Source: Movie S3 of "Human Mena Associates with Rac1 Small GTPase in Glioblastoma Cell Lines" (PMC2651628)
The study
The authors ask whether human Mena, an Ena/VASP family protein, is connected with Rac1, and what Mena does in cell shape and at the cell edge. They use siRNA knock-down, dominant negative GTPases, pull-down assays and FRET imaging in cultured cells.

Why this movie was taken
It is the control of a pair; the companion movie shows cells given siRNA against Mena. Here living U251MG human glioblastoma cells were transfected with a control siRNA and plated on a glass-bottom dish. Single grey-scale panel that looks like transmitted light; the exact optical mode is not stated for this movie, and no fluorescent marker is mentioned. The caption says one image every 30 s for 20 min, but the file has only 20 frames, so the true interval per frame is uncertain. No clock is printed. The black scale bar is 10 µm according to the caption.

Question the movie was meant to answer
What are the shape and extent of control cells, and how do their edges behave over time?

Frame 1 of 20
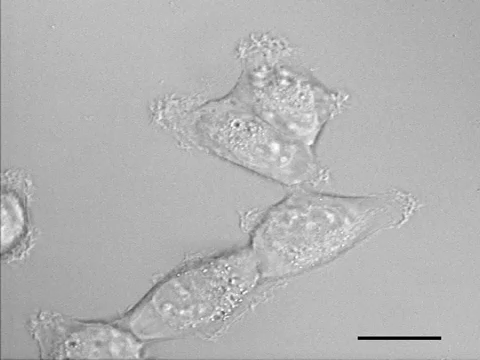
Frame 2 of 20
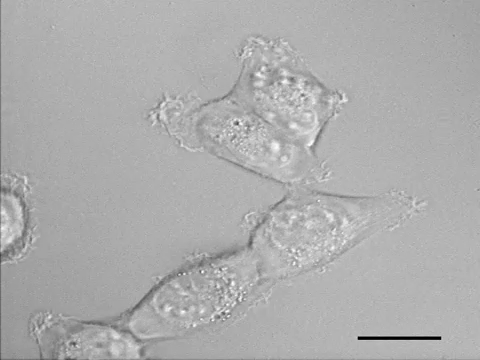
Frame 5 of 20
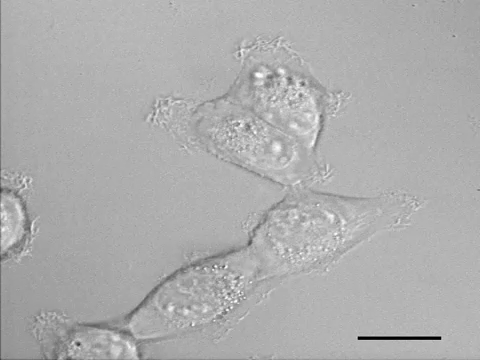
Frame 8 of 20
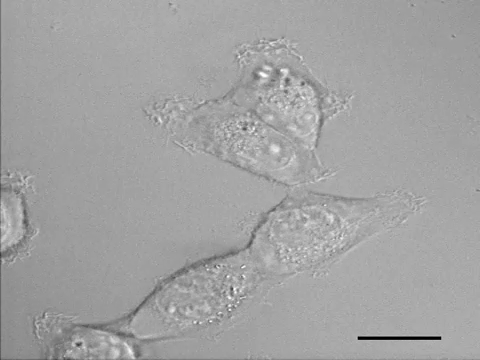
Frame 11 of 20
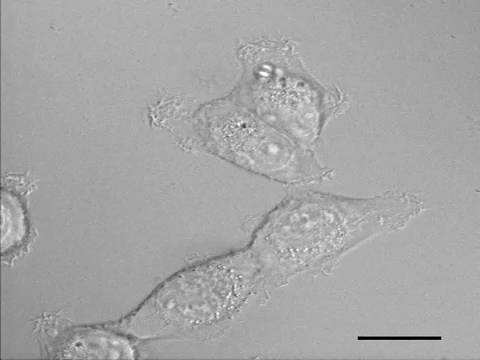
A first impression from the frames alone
One flank site fires ruffles in repeated bouts, perhaps quasi-periodically. Seen: the same short stretch of margin carries a clear frill in frames 1-2, a weaker one in 3-4, a renewed one around 5-7, a thin curved sheet in 12, almost nothing in 13-16, and a new sheet in 18-20. The strongest bouts fall about 5-7 frames apart, while the border on either side stays smooth. Established: lamellipodia can cycle through adhesion-contraction feedback, and Rac/Arp2/3 networks can be excitable. Inference: the site may hold a lasting adhesion or Rac activator with a refractory time. With three to four bouts, weak frills in between and an uncertain frame interval, real periodicity is only a suggestion.

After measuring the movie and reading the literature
One cell-edge patch ruffles, collapses, then regrows
On one short stretch of one glioblastoma cell's side, a thin ruffling sheet waxes and wanes, almost vanishes once and grows back; no rhythm could be shown, and the behaviour resembles the known cycle of lamellipodium collapse and regrowth.

What cannot be tested comes first. The movie has no marker, so adhesion, Rac activity and refractory time are untested; there is no second control movie; and with 20 frames only a strong rhythm could be detected. Simulated rhythms of 5-7 frames were found in 14-28% of runs at one noise SD and 61-100% at three.

The claim kept is small: 1 site in 1 cell shows 1 near-complete collapse and regrowth. A thin ruffled sheet stands outside the upper flank of the tip cell, close to its junction with the middle cell. It is strong at frames 1-2, weaker at 4, stronger at 6-7, falls to background at 16 and regrows in 17-20. Of six tiles along this flank, the three near the junction fluctuate and the two farthest remain at background. Frames 1-12 are one fluctuating frill, not several bouts, and the frame-12 sheet is minor. The three clear maxima lie about 5 and 13 frames apart; the first and last are cut by the movie ends. The last sheet is wider than the first.

No periodicity exceeds short-memory noise, so the quasi-periodic reading is unsupported, though not excluded. Drift and repeated frames are ruled out. One measurement counts against a purely local cause: after detrending, the raw contrast follows the top lamellipodium of another cell (rho 0.68), although three other structures show no such link. Some small fluctuations may therefore be optical. The quiet spell is not simply global, because that lamellipodium stays bright while the site is near noise. A flat sheet hidden in transmitted light remains possible.

The best explanation is ordinary ruffling at a permissive bit of margin, with one collapse and rebuilding. The border moves inward during the rebuilding, but step-by-step changes in border and reach are unrelated, so retraction as trigger is not shown.

The two independent recordings among the other movies do not settle it: the knock-down cell's whole outline moves, and the fluorescent cell shows, by eye, a continuous ruffling rim.

The source paper uses this movie for cell spread. Its nearest result is Figure 1F, an oscillatory Mena/Rac1 signal in another cell. The nearest opened paper, PMC3914813, describes lamellipodia that form, collapse and re-form, citing cycles of about ten minutes. What remains new is one unmarked U251MG example, which is weak evidence for any spatial memory.

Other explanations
1. Lasting Rac activator or adhesion with a refractory time and quasi-periodic firing: about 5%. For: confined site, approximately the same place, 1 full off-on event. Against: no periodicity over short-memory noise (noise-normalised p 0.76-0.88 and 0.51-0.62; raw p 0.95 and 0.28), unequal gaps of about 5 and 13 frames. Not excluded: with simulated 5-7-frame rhythms the tests found only 14-28% at amplitude 1 SD and 30-74% at 1.5 SD, and 61-100% at 3 SD. Activator, adhesion and refractory time need markers and cannot be tested here.
2. Local retraction triggers the f17-20 regrowth: about 10-15%, as trigger of that bout only and compatible with the main explanation. For: border moves in about 12 px over f14-20 there, against 2.5 px farther up. Against: frame-to-frame changes of reach and border are unrelated (rho -0.21, p 0.38; without the last step -0.11, p 0.66), reach is itself measured from the border, the f20 border is uncertain, and the f5-7 revival had no border movement.
3. A flat or tilted sheet invisible at f13-16: about 10% for the whole quiet spell. For: transmitted light can hide flat sheets, and f13-15 are slightly above noise. Against: regrowth starts at a corner and spreads. Needs fluorescence or a focus series; cannot be run.
4. Global focus, light, drift or compression: about 5% for the whole pattern, perhaps more for small fluctuations (rho 0.68 above). Against: negligible drift, flat empty patch, other structures bright during the quiet spell.

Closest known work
Nearest: PMC3914813 (opened), a model of transient lamellipodia that form, collapse and re-form, citing PtK1 cells (Burnette et al., read only through this paper) with whole-lamellipodium cycles of about 10 minutes and 1-2 min edge cycles. Same: generation, collapse, regrowth. Differs: other cells and measured cycles. Left as new: only one U251MG example on a flank beside a cell junction, without rhythm or mechanism.
PMC4167701 (opened): local protrusion and retraction (about 38 s and 28 s) beside marked filopodial adhesions in fibroblasts; faster, adhesions seen.
PMC10297213 (opened): Rac1/Cdc42 model of ruffling with transient edge patches; biosensors and simulation.
PMC7380942 (opened): Rho/Rac oscillation at the front, waves reaching the rear; no isolated flank ruffle.
PMC4766498 and PMC10724141 (abstracts only): Rho GTPases in protrusion-retraction cycles.
PMC2651628 (source): oscillatory Mena/Rac1 signal in a lamellipodium.

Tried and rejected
Periodicity: not found, but the power test shows that a weak rhythm would be missed. Retraction as step-by-step driver: no correlation. Focus: noise-normalised correlations absent, but raw detrended correlation with the top lamellipodium 0.68, kept as evidence against. Perimeter scan: moving edges and small windows inflate it, so no count is taken. A second on-off site on the middle cell's lower flank: its late rise is the cell body entering the window, so it is not a repeat; correlation with our site 0.27, p 0.25. S1 rim intensity: no autocorrelation, but no positive control was run and Fig. 1F shows peaks, so this null is weak. Frame interval unknown: about 1 min if 20 frames span 20 min, 30 s by the caption's interval.

